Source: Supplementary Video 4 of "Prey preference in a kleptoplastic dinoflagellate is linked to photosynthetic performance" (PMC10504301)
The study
The authors work with cultured Durinskia capensis, a dinoflagellate that takes up diatoms and temporarily keeps their organelles, including plastids, for photosynthesis. They offer it different diatom species, ask whether it chooses among them before feeding, and examine photosynthesis of the diatoms before and after uptake.

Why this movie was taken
It belongs to a feeding experiment in which single cells or cell clumps of four diatom species were added to D. capensis cultured for three weeks without free-living diatoms. Here a clump of Nitzschia inconspicua was added; a red circle in the opening frame marks it. A second clump and scattered small cells in view are not labelled. Single panel, light microscopy, colour camera, no fluorescent marker; colours are not reporters. Wild-type or transformed status is not stated for this movie. No clock or scale bar is visible in the frames supplied; frame interval and playback speed are not stated. Camera recordings were limited to 15 min each. The experiment was repeated 5 times.

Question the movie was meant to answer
How do D. capensis cells behave towards a clump of this diatom?

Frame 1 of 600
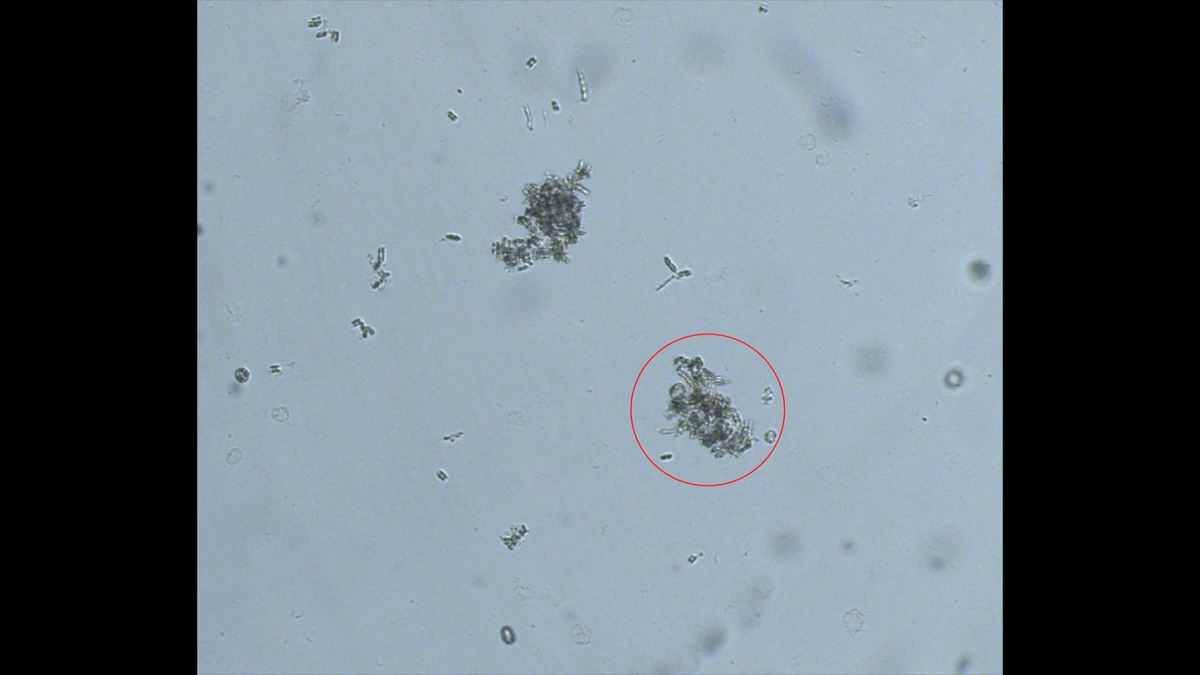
Two kinds of single-celled alga meet here. *Durinskia capensis* is a dinoflagellate that normally swims with two flagella. It is known to feed by pressing its ventral side to a diatom and drawing out the organelles through a peduncle, a thin feeding tube, leaving the frustule behind; it loses the diatom nucleus within about a week but keeps the plastids until they decay over roughly two months [PMC6642167]. *Nitzschia inconspicua* is a small pennate diatom encased in a silica frustule; its clumps are probably held together by secreted mucilage. It is not useless as prey, since co-culture with it kept *D. capensis* plastids intact in earlier work [PMC6642167]. After three weeks without free-living diatoms the dinoflagellates should have reason to feed, though how depleted their plastids are cannot be read from this frame. The test is whether swimming cells find the clump, stay, attack or feed. A peduncle is too fine to expect to see here, so feeding would show mainly as one cell held against an emptying diatom.

At the start, the circled clump is a loose mass of rod-shaped diatoms, their pigmented contents visible through clear walls. One rounded cell, larger than the diatoms, lies against its flank and another sits just beside it; both are plausibly *D. capensis*, but a still frame cannot show whether they are attracted, feeding or resting. No crowd has formed around either clump. The faint, empty-looking rounded outlines elsewhere are probably shed thecae or dead cells.

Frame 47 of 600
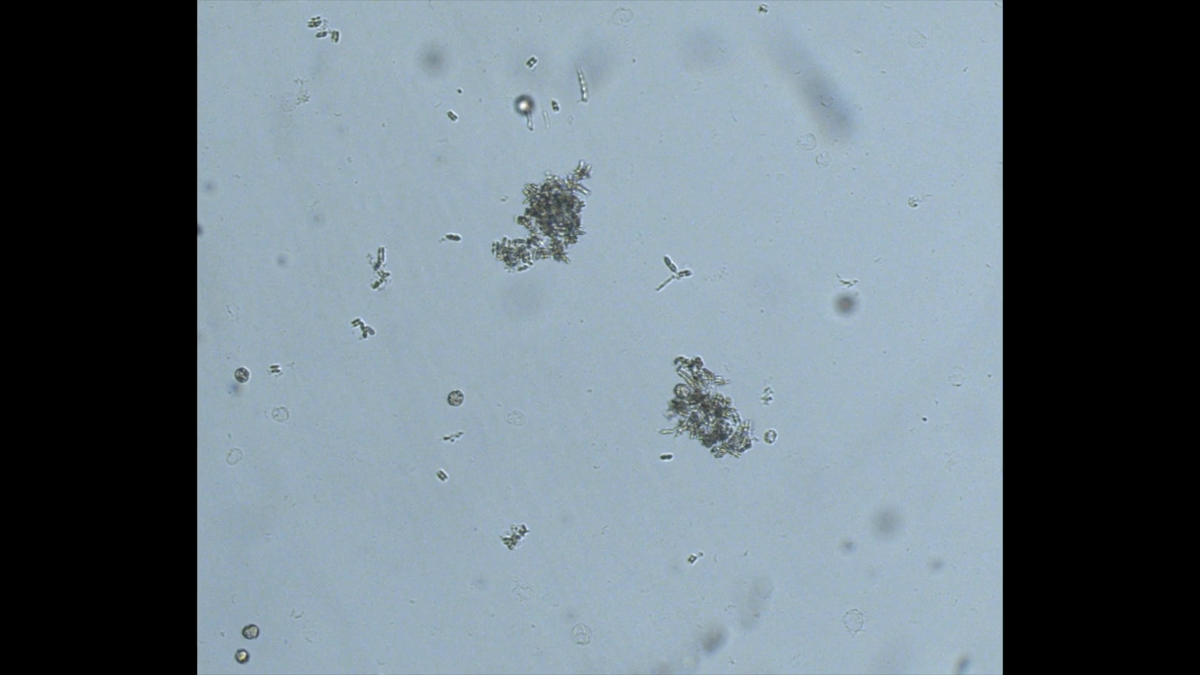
The *D. capensis* cells are swimming freely, and the clump has not yet drawn a crowd. Rounded cells cross the open water and pass in and out of focus, so they are moving through depth as well as sideways, as expected of flagellate swimming. One comes in from the far border on a course toward the marked clump, another approaches the unlabelled clump from outside, and an out-of-focus one swims past the marked clump in a wide arc that carries it round beyond both clumps. These differing headings fit searching better than shared attraction or bulk flow, especially as the diatoms stay in place.

At the marked clump, the rounded cell on the flank sinks out of sight among the diatoms, then pops out as an oval body just off the edge and settles back against the flank. It is probably one active dinoflagellate probing the surface, although one cell could have replaced another while hidden. Its neighbour just off the clump stays put and may be resting. No uptake is visible. The pale outlines also remain motionless, supporting their reading as empty coverings or dead cells.

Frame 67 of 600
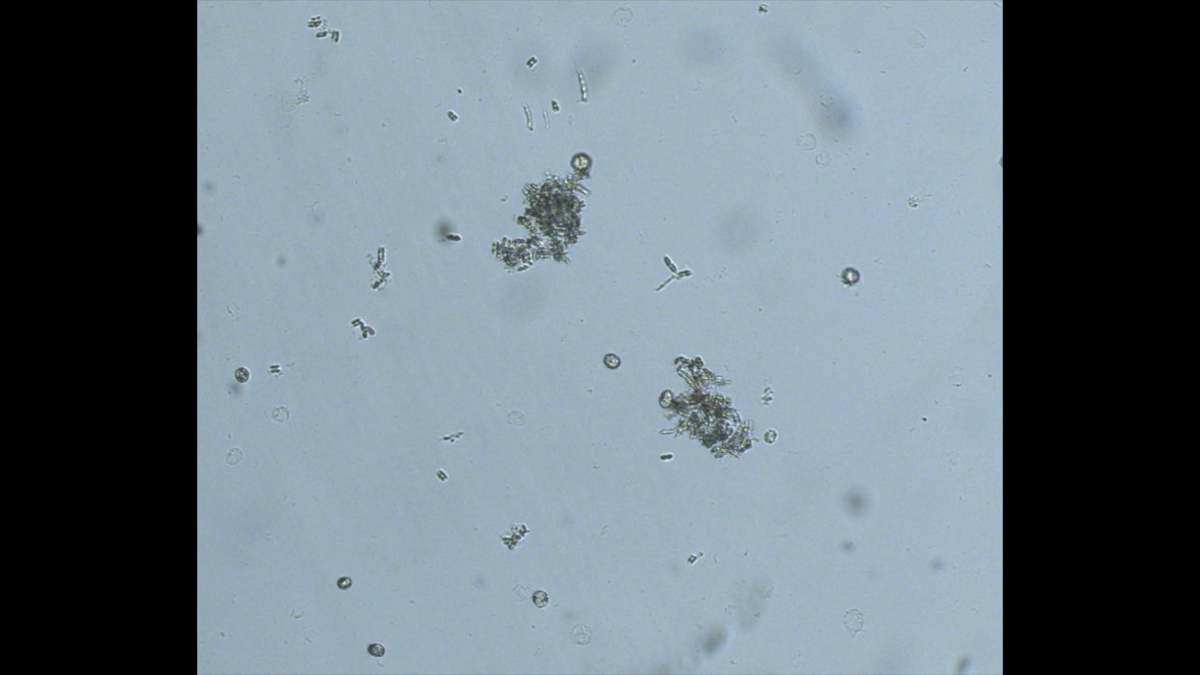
A *D. capensis* cell has gone from cruising to stopping at diatoms. It swims steadily down onto the projecting tuft of the unlabelled clump, then halts there and changes from a narrow to a round outline, so it turns in place. That could be the start of contact inspection, though overlap in projection does not prove touch, and the stop is brief so far. Its outline varied on the way in too, consistent with the rolling swim that the two flagella give dinoflagellates.

At the marked clump, the flank cell shifts outward until it protrudes from the edge, still engaged and with no visible uptake. Another swimmer nears it by a zigzag with an uneven pace, more like search with repeated reorientation than a direct run up a chemical gradient. Three more cells enter or cross from below, broadly in the clumps' direction, but others take different headings, so general attraction is not yet shown.

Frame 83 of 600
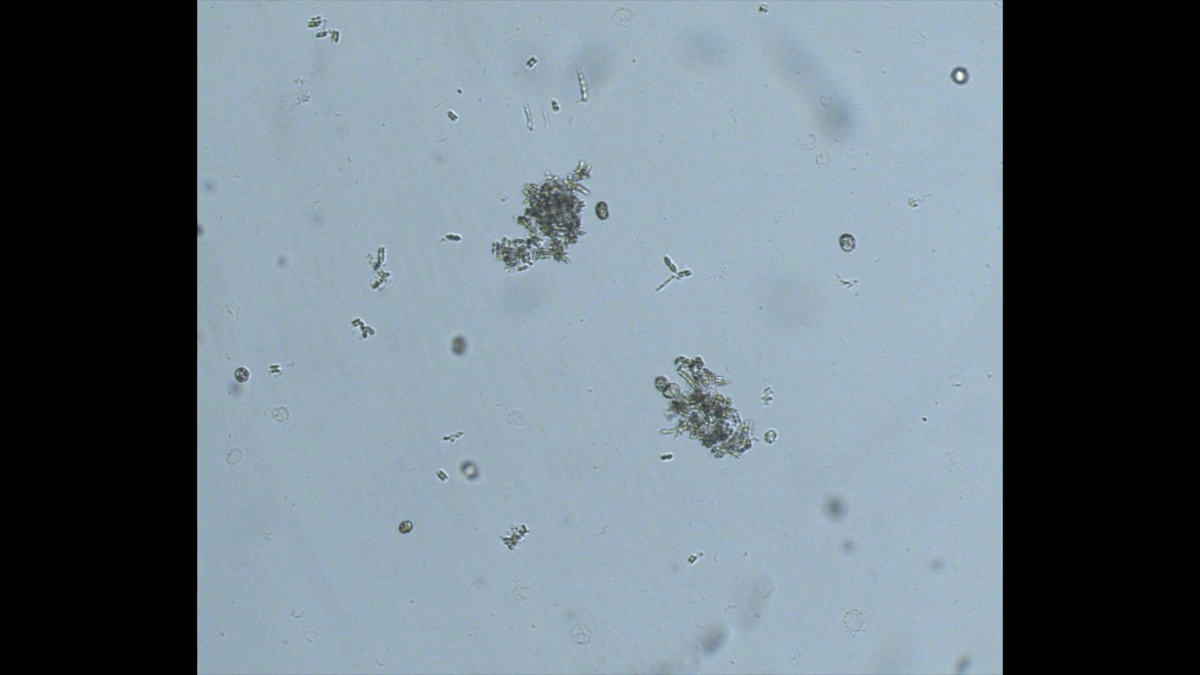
The *D. capensis* cells now look selective about where they linger: one joins the marked clump while others break off or pass diatoms by. The zigzag swimmer closes on the flank, slows just short of the cell already there, then turns and moves in beside it, so two rounded cells overlap at the edge. Slowing before arrival suggests it senses the clump or its neighbour, by dissolved cues or water disturbance, but a chance turn could look the same. Neither cell shows uptake.

At the unlabelled clump, the cell on the tuft leaves almost at once, but then curves back along the flank. Its stop was therefore a brief encounter, not the start of feeding, though turning back keeps it close to prey.

Elsewhere, one cell crosses a small diatom group without stopping, and another hovers beside a pale fragment before leaving it behind. Two cells at one clump is still too few to show recruitment.

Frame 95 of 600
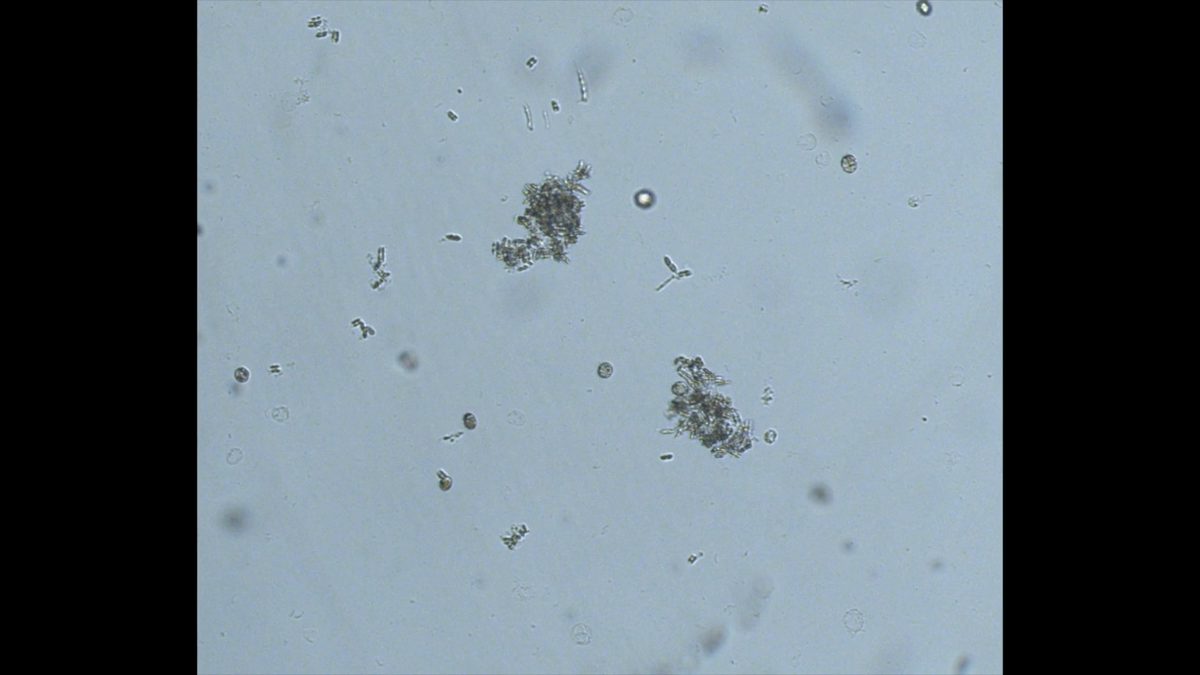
The *D. capensis* cells are still making short visits rather than gathering. At the marked clump, the darker of the two overlapping cells backs out and swims into open water, while the paler one stays, settling slightly deeper among the diatoms. With no sign of uptake, that retreat fits a brief inspection that did not trigger feeding. The cell that had curved back along the unlabelled clump pauses at its flank, then also leaves, going out of focus as it changes depth.

Another swimmer meets a small isolated diatom pair and now overlaps it, but it arrives at an even pace without braking as it crosses. It is therefore probably passing over the pair rather than stopping to test it, unlike the cells that slow or halt at the clumps. Two further cells pass each other in opposite directions at different depths, without visible response, and others head away from both clumps, so search remains undirected overall.

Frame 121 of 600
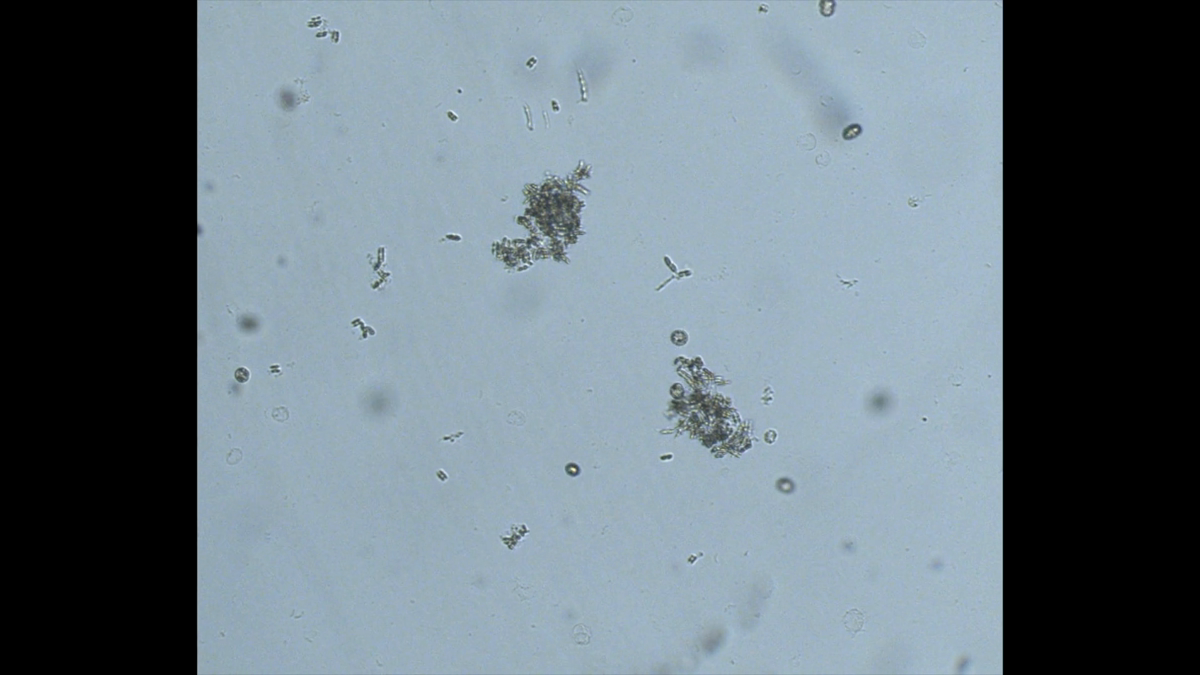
One *D. capensis* cell now returns to the marked clump, so a retreat does not necessarily mean rejection. The swimmer in open water beside the clump, probably the one that backed out earlier, turns back, overlaps the resident cell on the flank, withdraws, then curves around to the clump's tip. Repeated approaches with turns would keep a predator near prey while it samples cues, although the neighbouring cell could also be what draws it. The resident stays at the flank, with no visible uptake.

The cell at the isolated diatom pair swims off, leaving the pair behind: an encounter without capture. Two out-of-focus cells move nearer the marked clump from its far side, one slowly and one faster, perhaps at other depths. Others still leave, including two heading away above the clumps; one of these alternates between round and oval outlines, consistent with a flattened body rolling as it swims. Local revisiting is therefore clearer than general attraction.

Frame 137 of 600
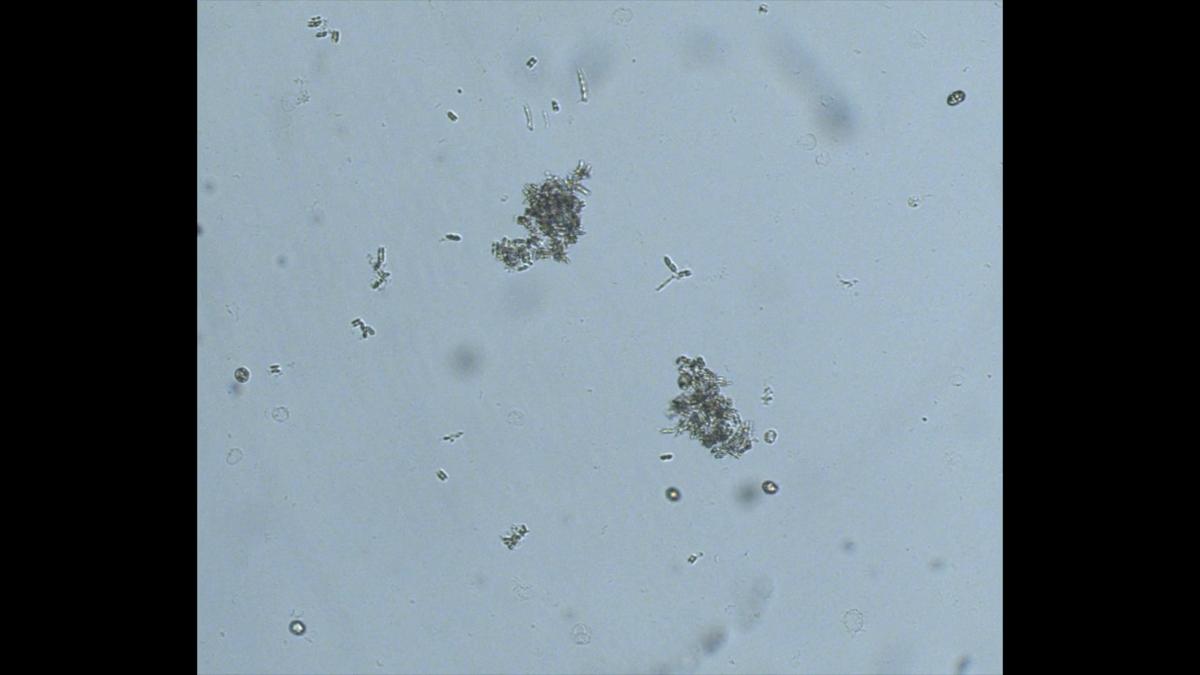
The *D. capensis* cell that had circled to the tip of the marked clump now commits to closer contact: it skirts the tip, slides down the far side and moves in over the diatoms, where its outline is lost among them. Meanwhile the resident keeps to its flank, easing only about half a cell inward and turning, so that the two briefly lie side by side before only the resident can be made out. Moving along and into the mass looks like inspection of successive diatoms, probably by contact, but the newcomer could be above or below them, and neither cell shows uptake.

Three other swimmers are now just below this clump, without having joined it. One travels steadily across from open water, another drifts slowly into the focal plane, and the out-of-focus cell passes by at another depth rather than turning in, so its earlier approach was not evidence of attraction. Other cells still swim away or enter far from prey. The clump is therefore holding cells that have already reached it better than it is visibly drawing distant ones.

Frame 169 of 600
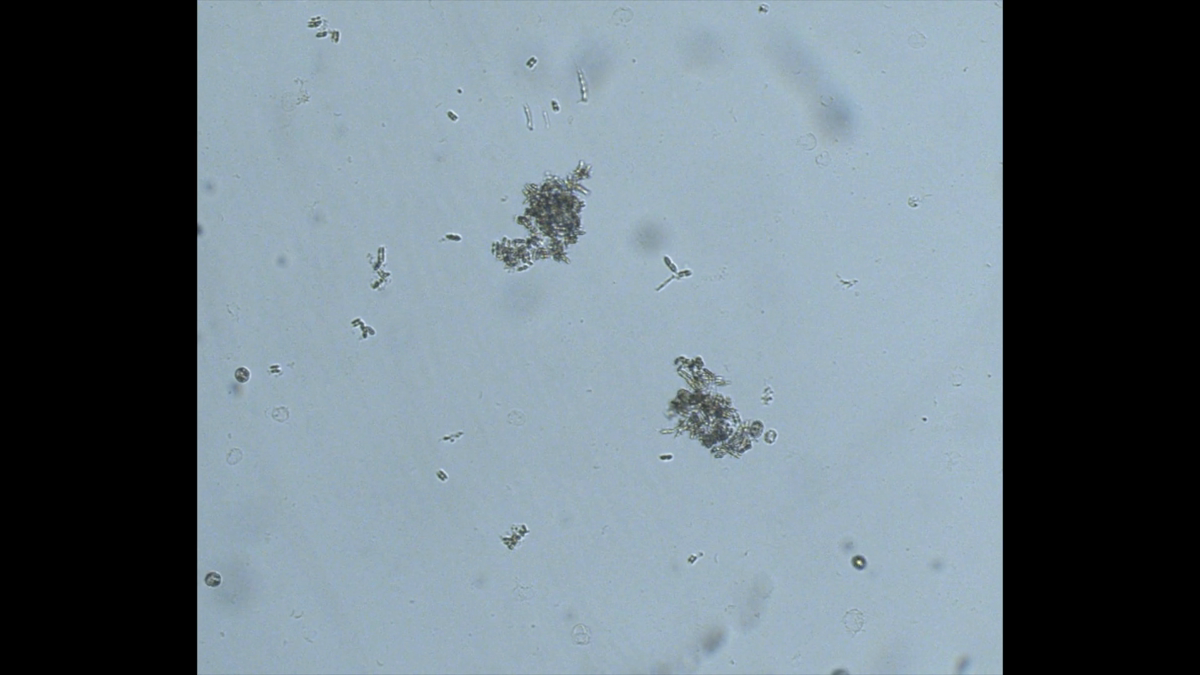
The two *D. capensis* cells at the marked clump prove still separate and active, and both stay with it. The resident remains visible as a rounded body on its flank, then sinks inward until the diatoms nearly hide it. The other very probably is the cell that emerges into open water on the opposite side; it turns straight back onto the clump and works along that edge to its lower end, beside the long-stationary neighbour. Such leave-and-return, repeated at a new site, resembles the pre-feeding attack filmed elsewhere in this study, in which a cell stays at a diatom while turning and changing sides. Here, however, neither cell is seen to fix on one diatom or empty it, and a peduncle would be too fine to see, so feeding has not been shown.

The three swimmers below the clump all depart. Two converge until nearly side by side, then separate, so a close meeting alone does not keep cells together. Another, out of focus, skirts the unlabelled clump without stopping. Retention after arrival is now clearer, while attraction from a distance still lacks support.

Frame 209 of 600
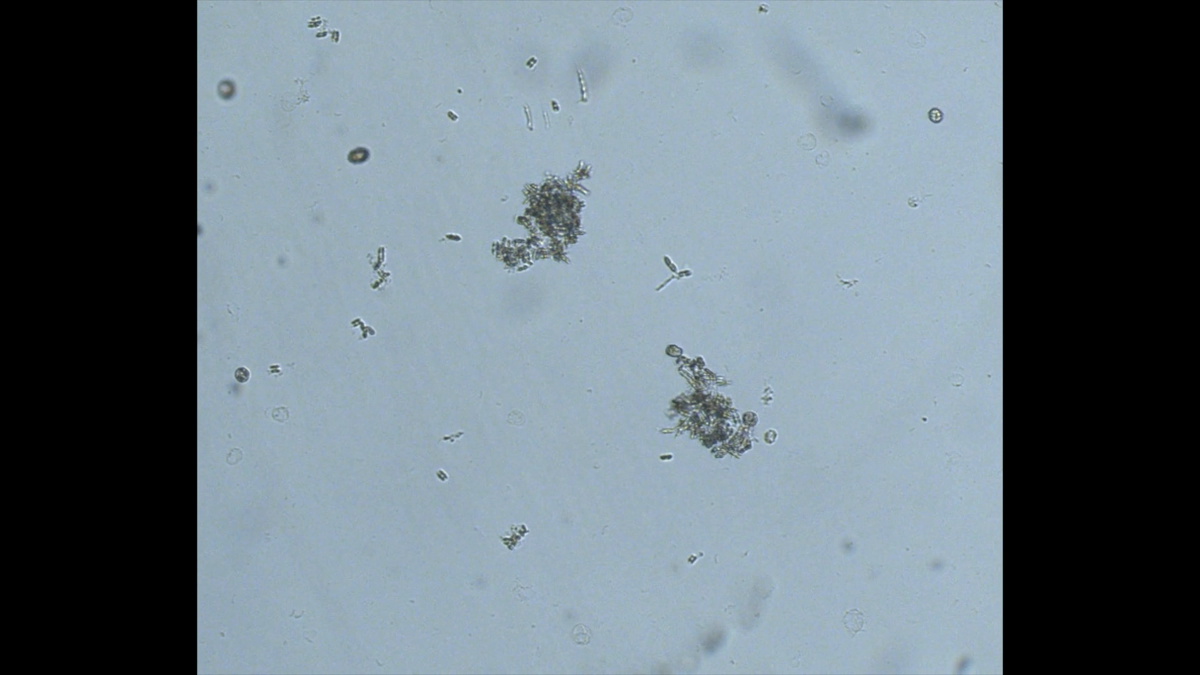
The two *D. capensis* cells at the marked clump keep working along its surface, so their stay looks like continued inspection rather than attachment at one feeding site. One emerges on the upper flank, pauses there as a rounded cell, then moves out to the projecting tip. The other shifts back and forth along the lower edge, briefly coming up against or overlapping the stationary neighbour before moving back up over the diatoms. These short, reversing moves would let a cell sample many frustules by contact or short-range cues. Neither cell has visibly taken in a diatom, so they may be finding no suitable prey or simply still testing.

The clump has gained no newcomer. The out-of-focus swimmer between the clumps heads steadily away from both, and another leaves well below. Of three cells that enter at the sides, one travels toward the unlabelled clump's side of the field while the others climb past the prey, so distant cells still share no heading.

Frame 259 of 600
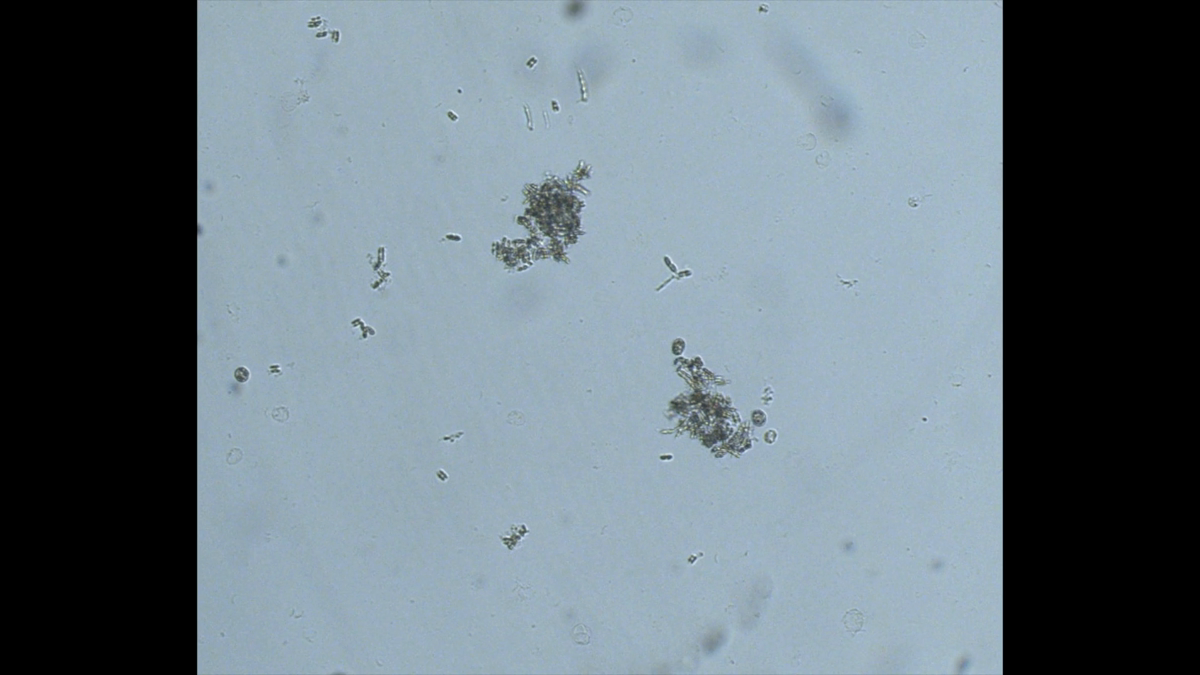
The *D. capensis* cells again split into brief visitors and persistent inspectors. A swimmer coming from the left passes above the unlabelled clump, then doubles back down to its upper edge, where it comes into focus at the diatoms' depth. It soon turns away and leaves the field. The turn-back suggests local sensing of the clump, perhaps by dissolved cues, but a chance turn could do the same. The quick exit shows that apparent contact alone does not commit a cell to feeding.

At the marked clump, both occupants stay. The cell at the tip slips down alongside, makes a short excursion into open water, then swings back to the tip and remains there, as expected if a local cue keeps bringing it back. The other holds the lower edge beside the stationary neighbour, then eases slightly outward. Neither visibly takes up a diatom. Other swimmers leave without approaching either clump, so retention of a few cells still outweighs any sign of recruitment.

